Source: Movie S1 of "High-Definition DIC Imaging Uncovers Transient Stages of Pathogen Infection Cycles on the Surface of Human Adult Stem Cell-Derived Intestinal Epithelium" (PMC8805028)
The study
The authors grow layers of intestinal epithelial cells from human adult stem cell-derived jejunal enteroids on coated alumina membranes in 3D-printed apical imaging chambers. They add gut microbes to the apical side and film them live by differential interference contrast (DIC) with a water-dipping objective.

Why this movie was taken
To record Salmonella enterica serovar Typhimurium at the apical surface of a confluent, differentiated layer, and to test image filters for tracking. The strain in the matching figure carries mCherry, but no fluorescence is shown here. Three stacked panels show the same field. Top: DIC, showing bacteria and the epithelial surface. Middle (TM): the median projection of the whole time stack is subtracted from each frame, to suppress what stays unchanged. Bottom (TM^2): TM pixel values squared, so dark and light differences both appear white on black. Real time; printed clock 0.00 to 5.95 s, 120 frames, about 0.05 s apart. Scale bar 10 µm.

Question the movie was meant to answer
How do individual bacteria behave over the epithelial surface, and how well can they be followed in each panel without a fluorescent label?

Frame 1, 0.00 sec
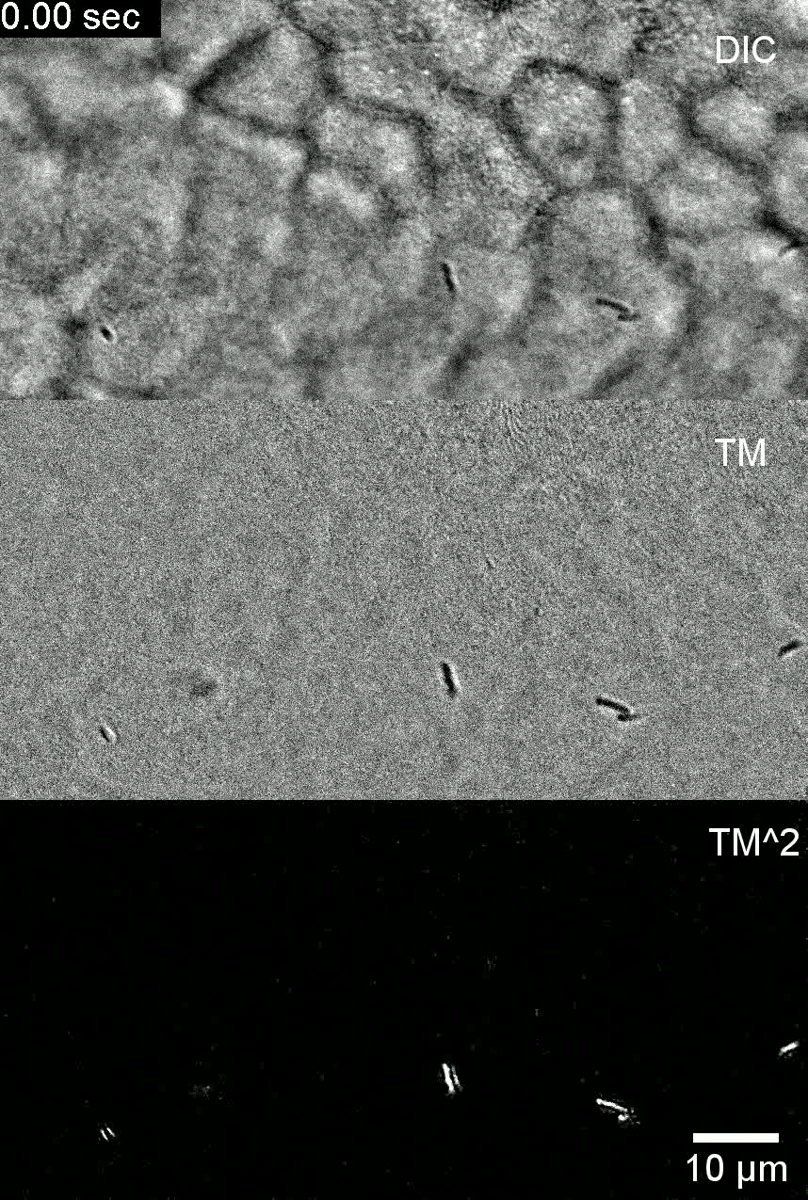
The jejunal enterocytes form a confluent sheet sealed by junctions, and Salmonella added to the apical side is now at or just above that surface. In DIC the cells appear as polygons roughly 10-15 µm across with dark borders. Some outlines are sharp and others blurred, probably because the apical surface is domed or uneven. In differentiated layers this face normally carries a microvillus brush border, with some mucus, though neither can be resolved here.

From other work, Salmonella swims with rotating flagella distributed over its body, is held near surfaces by physical forces, and scans for places to dock before its type III secretion system drives invasion (PMC3406100). Six seconds can capture swimming, pausing and attachment, but probably not the full course of entry.

Several rods about 2-5 µm long lie over the cells. The longest has a kinked end and could be a dividing cell or two touching bacteria; the shortest may be tilted. A faint smudge, clearer in TM than in DIC, is probably a bacterium out of focus above the layer. One frame cannot show motion. A rod that survives median subtraction could be travelling, but it could also hold its place and merely differ in pose or focus from its usual appearance; only a bacterium that never changed would be erased along with the epithelium.

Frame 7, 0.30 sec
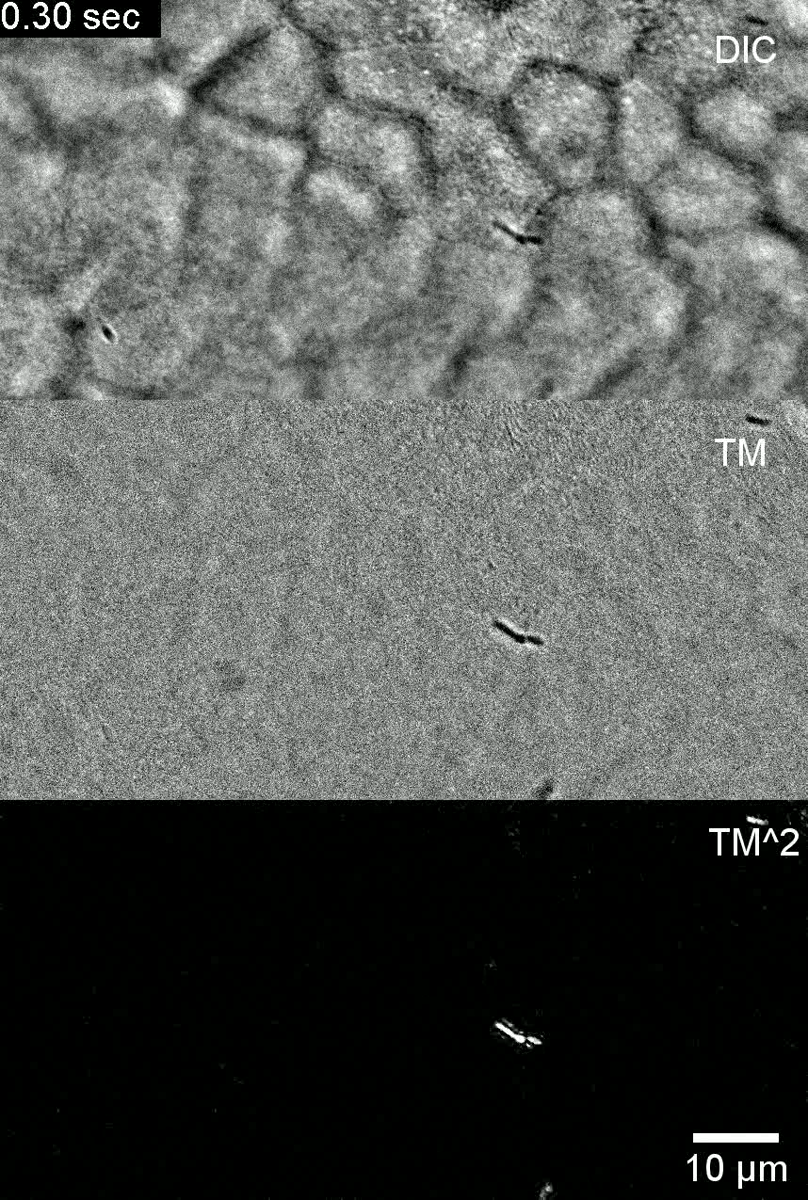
Salmonella is swimming rapidly over a sheet of enterocytes whose borders do not shift in 0.3 s. The kinked rod covers about 14 µm, roughly a cell width, on a nearly straight path (about 50 µm/s). A second rod leaves the field at about 75 µm/s, and one crossing from the field edge averages about 110 µm/s, above the roughly 25-55 µm/s usually given for Salmonella (PMC3406100), so fluid flow may contribute. Their differing headings rule out one uniform current as the sole cause, and flagellar bundles probably drive them.

The kinked rod's bend changes shape between frames while its halves stay together. That fits a bent, possibly dividing cell rolling against its flagellar bundle, which DIC cannot resolve.

The short rod stays put and appears to be docked or tethered, perhaps by a pole. It stays clear in DIC yet almost vanishes from TM, because subtraction treats a bacterium that keeps its place as background; its faint, changing TM trace probably reflects wobble. The smudge drifts only about 3 µm.

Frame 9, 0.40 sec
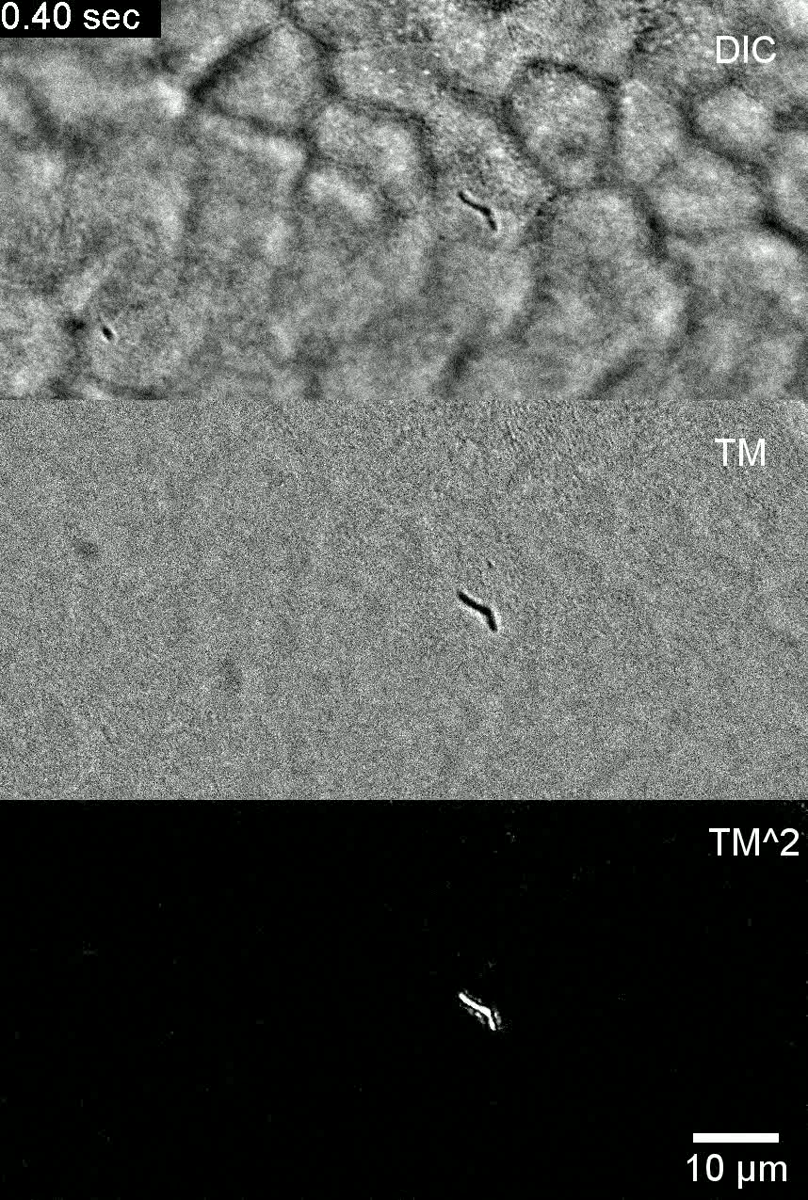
The kinked Salmonella keeps swimming, advancing about 5 µm in 0.1 s (still about 50 µm/s) over stationary enterocytes with no visible pause or tumble. Its trailing half changes angle sharply: nearly end to end at first, then offset alongside the front half with a notch between them, then bent the other way. Two rod-shaped bodies joined at a narrow septum, turned over as the flagellar bundle counter-rotates them, would explain this better than a single curved rod. A flexing joint is also possible, and 0.05 s sampling probably undersamples the roll.

The fast rod near the field edge covers about 5 µm in one 0.05 s step, then leaves. A new faint, defocused object, visible mainly in TM, seems to travel at an angle to both, probably a bacterium above the focal plane; if so, it further weakens a single current as the explanation.

The short rod stays put while its TM trace flickers, supporting wobble about an attachment. The older smudge barely moves.

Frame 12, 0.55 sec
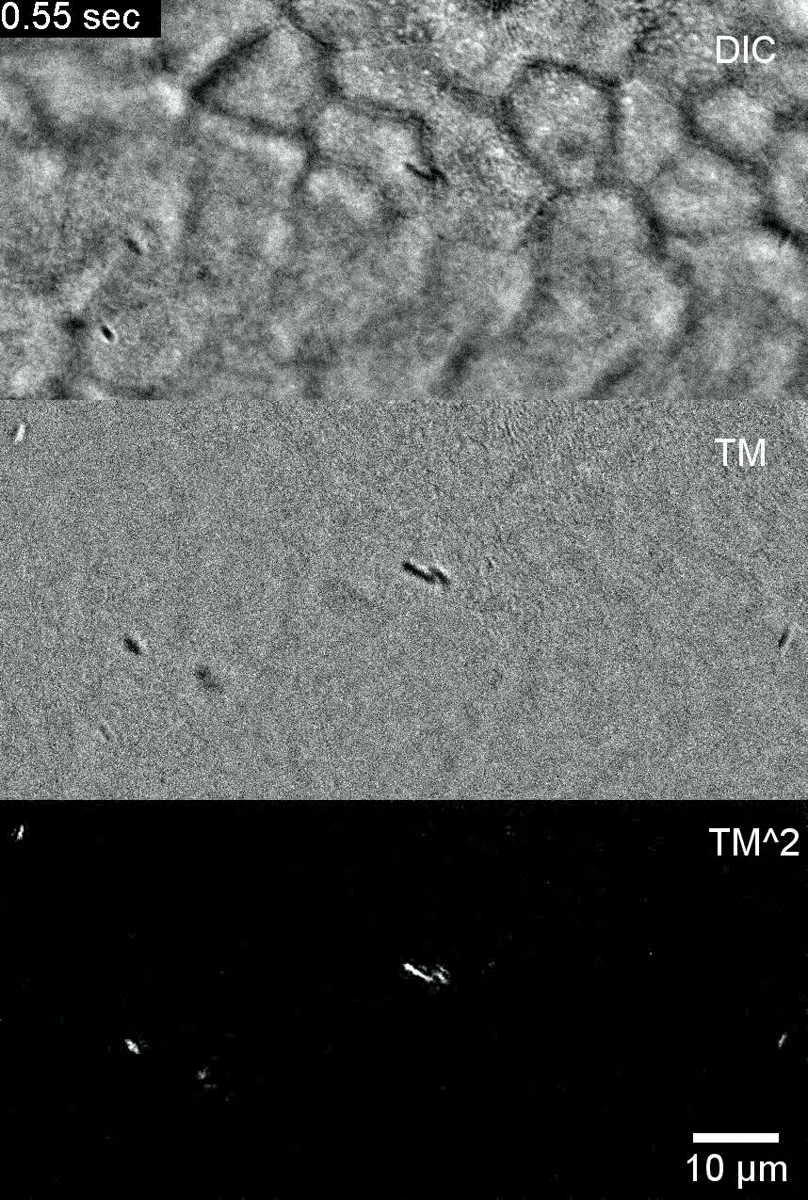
Salmonella is being exchanged between the fluid and the epithelial surface, not just gliding along it. The newer defocused object travels about 12 µm in 0.15 s (roughly 80 µm/s), darkening and sharpening until its rod shape shows in DIC. This supports a swimming bacterium entering the focal plane, probably descending toward the enterocytes. It heads almost opposite to the kinked rod, so no single current carries both, although depth-dependent flow could add to their speeds.

The kinked rod holds about 50 µm/s as its halves keep changing angle, now side by side and offset. It loses contrast while crossing an enterocyte border, perhaps tilting or leaving the focal plane. The older smudge drifts about 2.5 µm, slowing as it darkens, and may also be nearing focus. Two more rods appear at opposite field edges; one moves inward. The short rod remains in place, its weak, flickering TM trace still consistent with a tethered body.

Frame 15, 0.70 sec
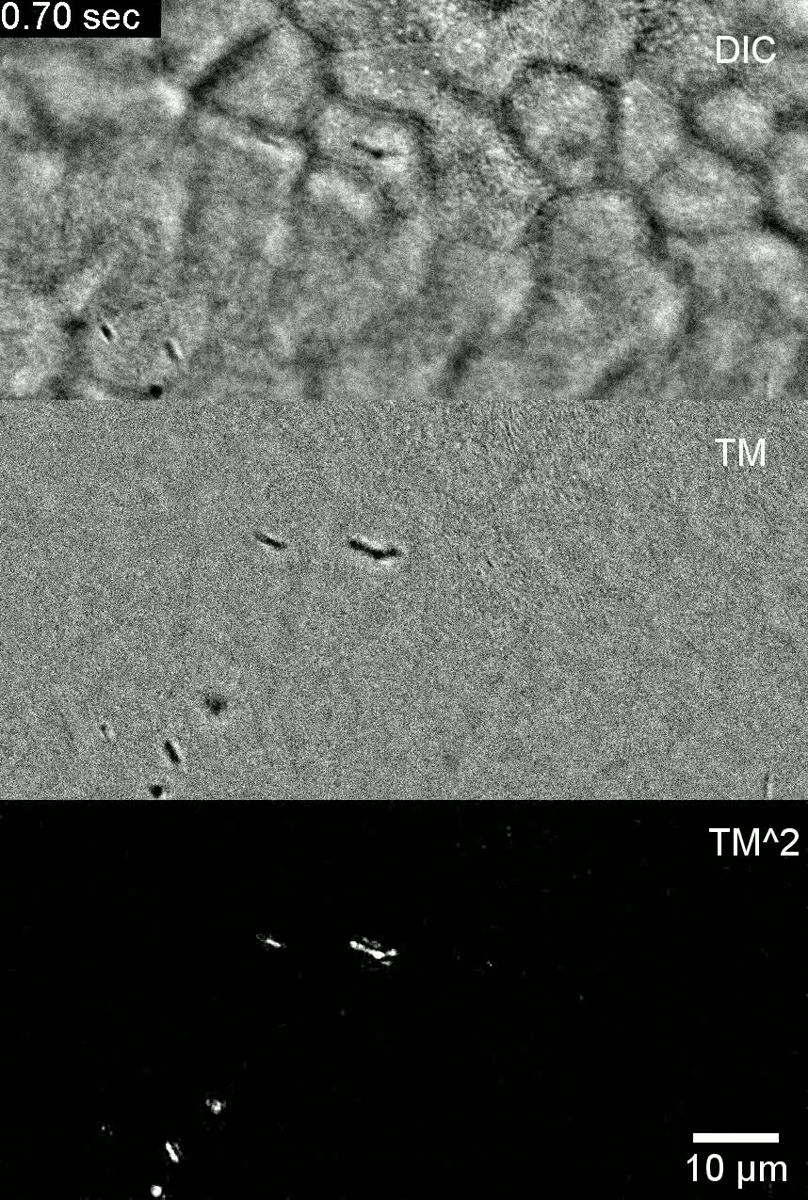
Salmonella keeps arriving at the enterocyte surface without stopping. A new bacterium ahead of the kinked rod changes from a faint blur to a rod visible in DIC within 0.1-0.15 s, probably by swimming down into focus. It moves parallel to the kinked rod but faster, about 70 versus 45 µm/s. The kinked rod regains contrast, and its halves still turn together.

The bacterium that came into focus earlier continues at about 85 µm/s, its long axis swinging as expected when a body wobbles against its flagellar bundle. It passes the docked rod, which only flickers in TM. One edge rod exits; the other crosses about 17 µm at nearly 120 µm/s before reaching the border.

These faster bacteria share a rough heading with the smudge, which still drifts about 20 µm/s as it darkens. A mild current may therefore assist them and oppose others, but swimming must supply much of the motion. A compact dark spot at the very edge of the field is probably another bacterium entering and partly cut off, although an end-on view is possible.

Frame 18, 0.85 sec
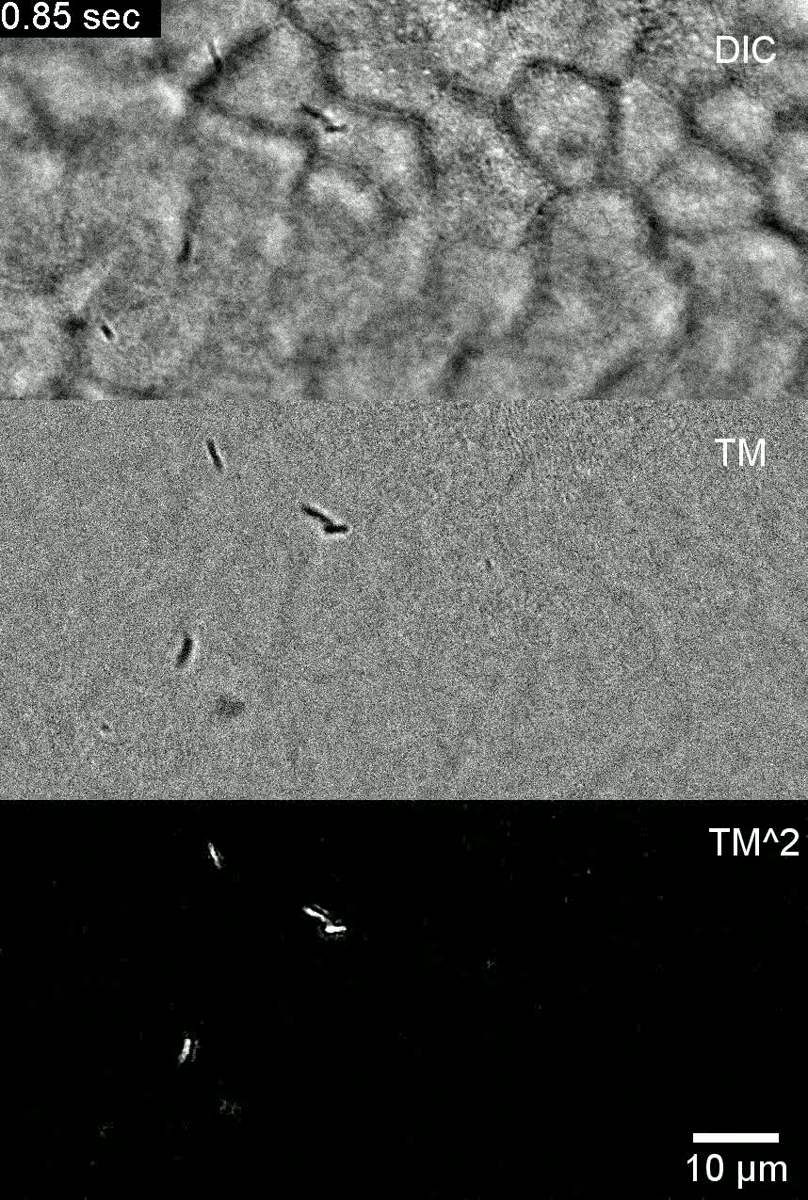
Salmonella is now shown swimming fast in opposing directions within a few micrometres of one another, which weakens the earlier idea that a mild current helps the fast ones. The bacterium that was entering at the field edge becomes a full rod and crosses about 17 µm at roughly 110 µm/s, passing close to the earlier swimmer, which leaves the other way at about 80 µm/s.

The rod ahead of the kinked one stops running parallel to it. Its path bends by about 30° and its body swings steeply, without slowing. Drag from the nearby epithelium, which curves swimming paths near surfaces in other work, could cause this, as could a brief tumble. The kinked rod holds 45 µm/s, its halves still rolling.

The smudge slows and fades, probably leaving focus rather than nearing it. The docked rod stays put. TM isolates rods that DIC blends into enterocyte borders.

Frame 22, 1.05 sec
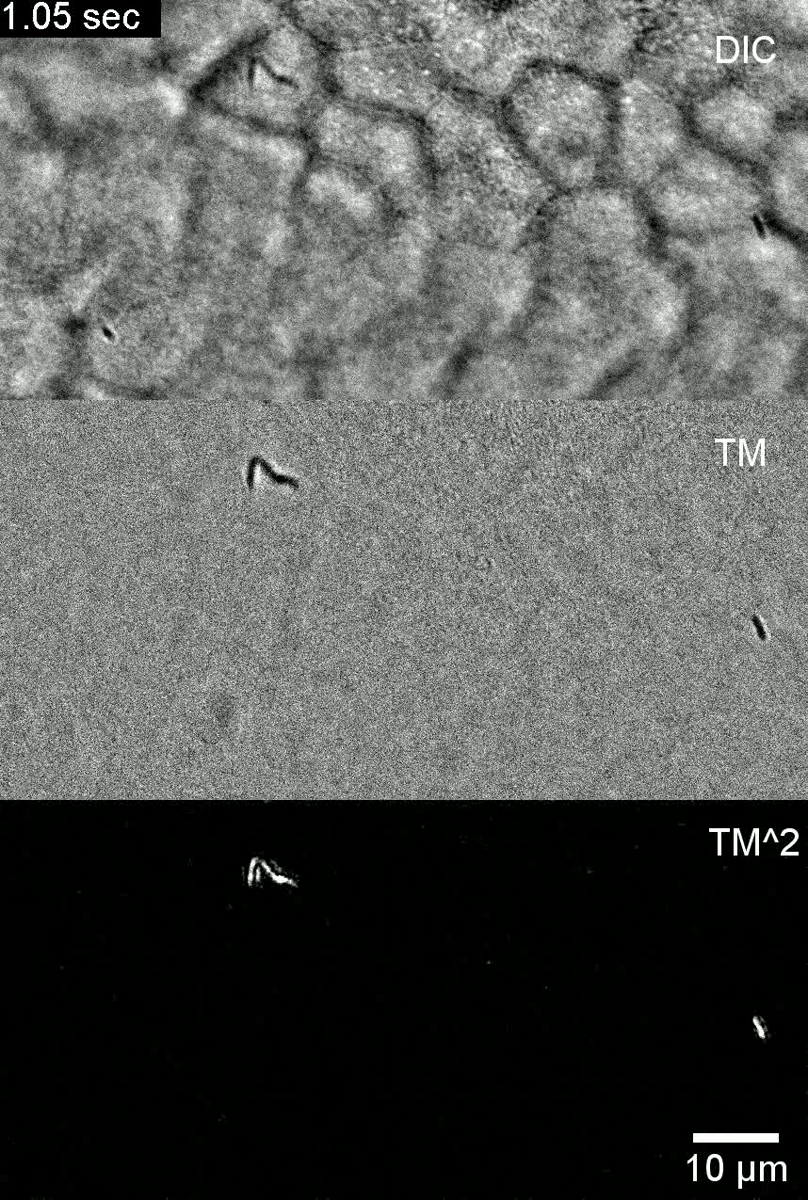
Two swimming Salmonella converge over one enterocyte, the clearest close encounter so far. The fast rod covers about 22 µm in 0.2 s (roughly 110 µm/s) and catches the kinked rod, which advances about 8 µm (40 µm/s). By 1.05 s their front ends meet in an inverted V. They may have touched, or one may be passing above the other; no deflection is visible yet. TM and TM^2 merge them into one object, so removing the epithelium does not keep crossing bacteria apart. The kinked rod's two halves straighten and bend again, still consistent with rolling.

The docked rod's TM trace strengthens at 0.90-0.95 s, then nearly vanishes, while its DIC position holds. A tethered body rocking out of its usual pose and back would do this.

The smudge stops drifting, turns and fades, perhaps tumbling or tilting away from focus. The rod formerly ahead of the kinked one exits, and another enters from the opposite edge at about 100 µm/s.

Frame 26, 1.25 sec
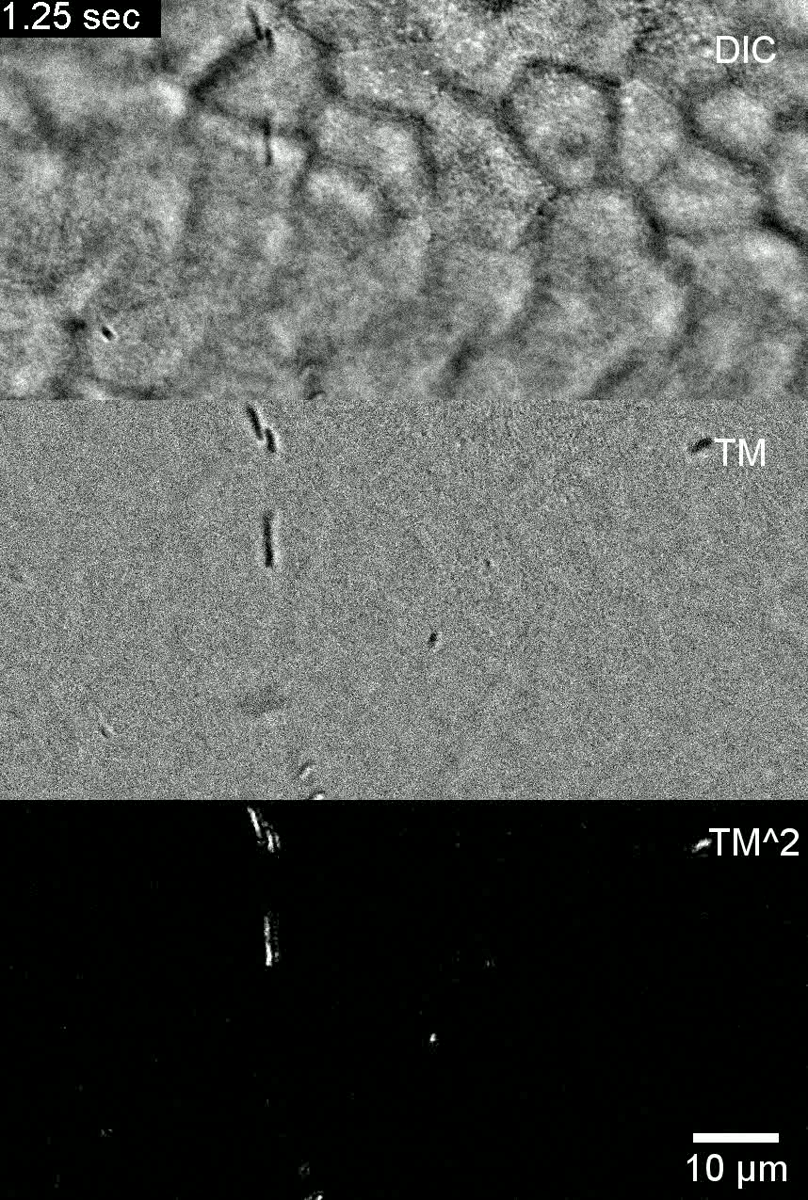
Crossing traffic continues, and the swimmers separate again without sticking together or to the enterocytes. The fast rod keeps its heading, passes the kinked one and exits, while a longer rod enters from that edge against them, at about 100 µm/s. The kinked rod does respond: it advances little until 1.15 s, its axis swings about 30° toward the fast rod's course, and it then resumes at roughly 50-60 µm/s on that steeper heading. Contact or close-range drag may have slowed and turned it, although a chance turn is possible and the overlap leaves identities slightly uncertain.

Another rod holds about 115 µm/s while its body appears successively rod-like, round (probably end-on), nearly crosswise and oblique. Keeping speed through these poses fits a body wobbling about its flagellar bundle better than a tumble. Its path bends smoothly by about 40°, as expected near a surface, though a helical trajectory is possible.

The smudge lengthens, rotates and moves again, about 4 µm in 0.2 s, supporting reorientation of a defocused bacterium. A new small rod crosses at about 130 µm/s. The docked rod keeps rocking in place.

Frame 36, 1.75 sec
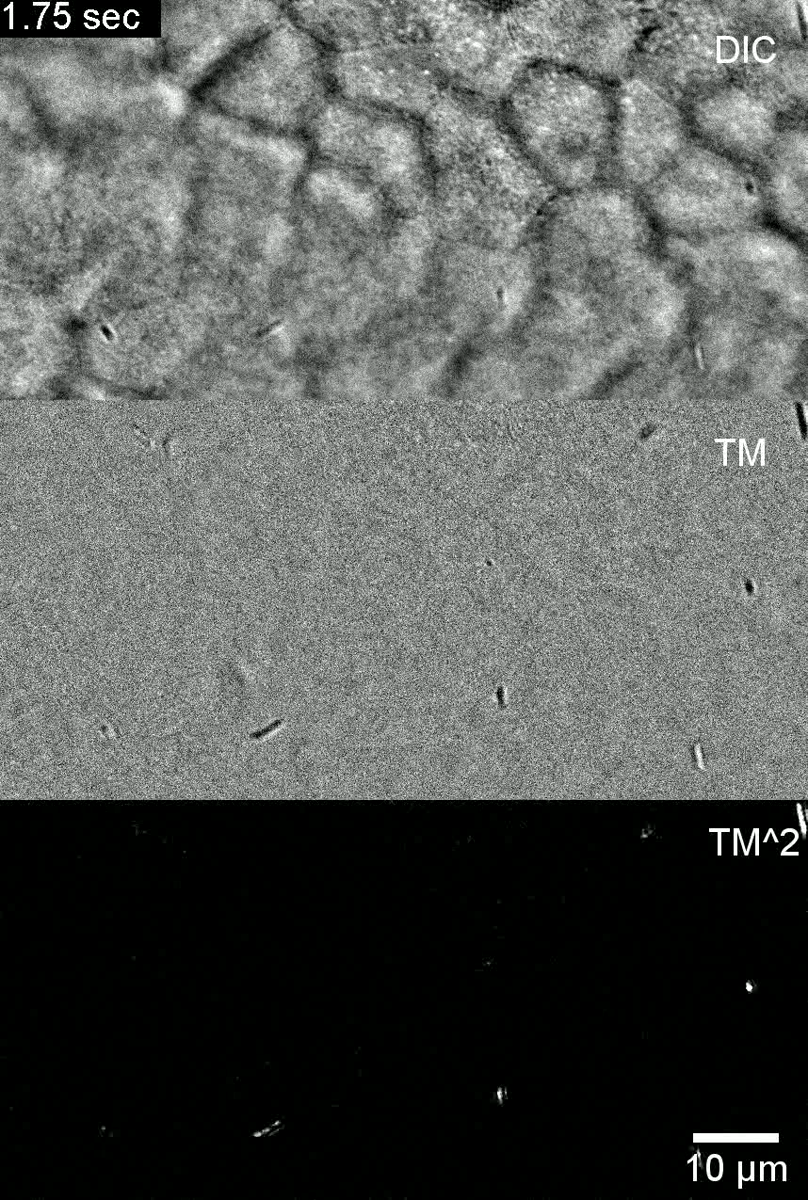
Salmonella near the same enterocytes now follow very different paths, as expected if they swim at different heights or carry differently arranged flagella. One small rod travels at about 100-115 µm/s, bends clockwise, almost stops for one step (about 15 µm/s at 1.55-1.60 s), then leaves at 115-145 µm/s, its heading turned by about 115° in all. Its body looks compact for much of this, so the stall may be motion mainly in depth; a brief surface contact or partial tumble would also fit. In other work, counter-rotation of body and bundle against a solid surface curves paths clockwise (PMC4438609). A second rod crosses the same area almost straight, about 55 µm in 0.5 s, so no shared current explains the turn.

The long rod, about 6 µm and perhaps nearing division, holds about 90-95 µm/s to the field edge, passing the smudge without deflecting, probably at another depth. Two swimmers skim the docked rod, but it neither detaches nor recruits them. The kinked rod leaves and others enter, with no new docking seen. TM keeps the smudge faintly visible, whereas TM^2 largely loses it.

